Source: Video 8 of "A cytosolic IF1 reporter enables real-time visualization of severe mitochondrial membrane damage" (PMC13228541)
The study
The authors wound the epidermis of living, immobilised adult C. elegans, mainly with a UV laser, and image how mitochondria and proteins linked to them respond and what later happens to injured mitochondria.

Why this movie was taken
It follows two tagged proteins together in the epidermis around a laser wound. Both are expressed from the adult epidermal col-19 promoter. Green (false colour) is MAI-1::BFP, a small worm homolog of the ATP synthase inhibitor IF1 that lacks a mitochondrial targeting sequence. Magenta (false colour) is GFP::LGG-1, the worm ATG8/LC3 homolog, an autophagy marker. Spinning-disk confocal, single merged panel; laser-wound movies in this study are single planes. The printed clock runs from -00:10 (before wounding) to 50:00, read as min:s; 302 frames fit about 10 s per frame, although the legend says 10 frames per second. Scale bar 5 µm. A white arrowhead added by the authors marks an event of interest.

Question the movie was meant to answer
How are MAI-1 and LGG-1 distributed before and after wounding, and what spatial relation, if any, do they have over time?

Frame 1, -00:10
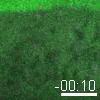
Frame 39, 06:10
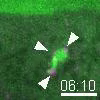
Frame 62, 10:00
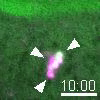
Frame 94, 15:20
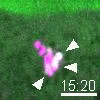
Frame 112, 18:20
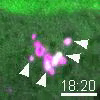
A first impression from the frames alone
LGG-1 starts at separate sites on one MAI-1-filled body, first at the thin tip, then spreads to line it. Seen: MAI-1 fills a body about 3 µm long before LGG-1 appears. The first LGG-1 punctum sits at the narrow tail tip (04:00-05:30), away from the MAI-1-rich head. Separate puncta then form at head and neck (about 06:10-07:00), and LGG-1 lines most of the body by 10:00. Inference: one injured organelle seeds several phagophores, and the starting sites are not set simply by local MAI-1 level. High curvature, an ER contact or a membrane rupture at the tip could set the first site. Order alone does not show that MAI-1 recruits LGG-1.

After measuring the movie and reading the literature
Autophagy marker starts at several damage-marked spots
In the one laser-injured body filmed in a worm's skin, the autophagy protein LGG-1 first appeared as a spot at the thin end, then about two minutes later at three more spots, before covering nearly the whole body in the imaged plane.

What cannot be tested comes first. This is one body, in one plane, in the paper's only LGG-1 movie. No z-stack, early autophagy marker or mitochondrial membrane marker accompanies it, so neither the number of phagophores nor the singleness of the mitochondrion can be shown.

A laser pulse in the worm epidermis produced an elongated MAI-1-positive body, roughly 4 µm long with a rounded head and narrow tail. LGG-1 then arrived at spots. It rose at the tail tip from 03:40, while neck and head stayed at baseline. Foci at the upper-right head, neck and upper-left head followed at 05:50-06:10. In 9 of 9 combinations of leak correction and threshold, the tip led by 110-150 s; the order among the upper three was not robust. Tip and neck were separated by near-background signal; neck and upper-left head only partly. LGG-1 covered 94% of the MAI-1 area in the plane by 08:20.

Two corrections to the first reader: the body is slightly longer than stated, and the first tip focus is not a lasting seed. It fades while a nub 0.6 µm away becomes the enduring one. A dip in image sharpness at the same time leaves focus change possible.

Inference: at least two LGG-1 membranes start on one large cargo and merge. The upper three foci may be one cup cut by the plane. Bright free puncta were absent beforehand: the detector's four hits were all arrowheads. Faint free spots were present, so docking from outside the plane stays open.

Two measurements went against tidier readings. Coverage does not generally run from edge to centre (rho near zero), although the head centre is late. And while the dim tip comes first and the bright centre last, above the tip brighter MAI-1 pixels turn on slightly earlier (rho -0.14 to -0.30). MAI-1 level is thus not the simple determinant here, but is not excluded as a contributor. Curvature, ER contact and rupture are untested.

The paper shows the 5-minute tip focus and 10-minute coverage in Fig. 7D and describes only recruitment and "fusion"; the review letter suggests local nucleation. Multiple starts on one mitochondrion that merge are already published in human cells, and a companion study proposed successive nucleation that scales with fragment size. What remains is an in-animal example after physical rupture; a tip preference or seed replacement would be new, but needs many more bodies.

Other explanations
1. One cup crossing the plane at several points (about 25%, mainly for the upper three foci, which would leave two starts). For: single plane (Methods); near-simultaneous upper sites; partial valley neck-headL. Against for the whole: tip lead of 110-150 s and deep tip-neck valley. Needs a z-stack.

2. A cluster of mitochondria at the wound, each with its own phagophore (about 12%). For: no TOMM-20 here; fragments separate later; the Fig. 7D wound circle encloses the body. Against: smooth continuous MAI-1 outline beforehand. Needs a membrane marker.

3. Vesicles docking, especially along the optical axis (about 7%). For: faint free spots exist; axial arrival would look like growth in place. Against: no bright free puncta in plane.

4. Display, bleed-through or channel lag (under 2%). Against: order survives all leak settings; Fig. 7D shows the 5-min tip focus in its own channel.

Fading of the first tip focus: seed loss, movement, or focus change. Green texture sharpness fell from 3.77 (frame 35) to 3.15-3.14 (frames 37-38) as it faded, though 3.15 is also the value at frames 24-25; later frames are contaminated by arrowheads. Undecided.

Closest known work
Nearest: PMC6739445 (opened; Dev Cell 2019), HEK293 with ivermectin. Instances where "multiple omegasomes formed on the mitochondria accompanied by multiple LC3-positive structures, before all coalesced into a single structure that engulfed its target"; ATG13 waves start from different regions of one fragment. Same: several starts on one damaged target, merging. Differs: cultured human cells, chemical damage, ubiquitin-dependent route, no MAI-1.

PMC8143212 (opened; 2020): proposes successive phagophore nucleation on one target; ATG13 rounds scale with diameter (r = 0.87); new ATG13/LC3 domains appear away from the main one on large fragments.

PMC6345886 (abstract only): LC3/GABARAPs drive receptor recruitment to growing phagophores.

PMC13228541 (source, opened): recruitment without site analysis.

Left as new: the same pattern in a living animal after laser rupture (1 body), the tip-first order, and possible replacement of the first tip focus.

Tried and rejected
General edge-before-centre coverage: tested per pixel and not supported, dropped. Bleed-through: order survives leak 0.13-0.25 and thresholds 30-80. Chance bright puncta: 4 hits in frames 2-62, all on arrowhead pixels; faint sub-threshold free spots do exist. Exact order of the three upper sites: not robust. Focus change as cause of tip fading: sharpness dips at frames 37-38, inconclusive. Repeated frames: none. Later tip-labelled rod as a repeat: set aside. Lysosome movies as a counterpart: different markers.

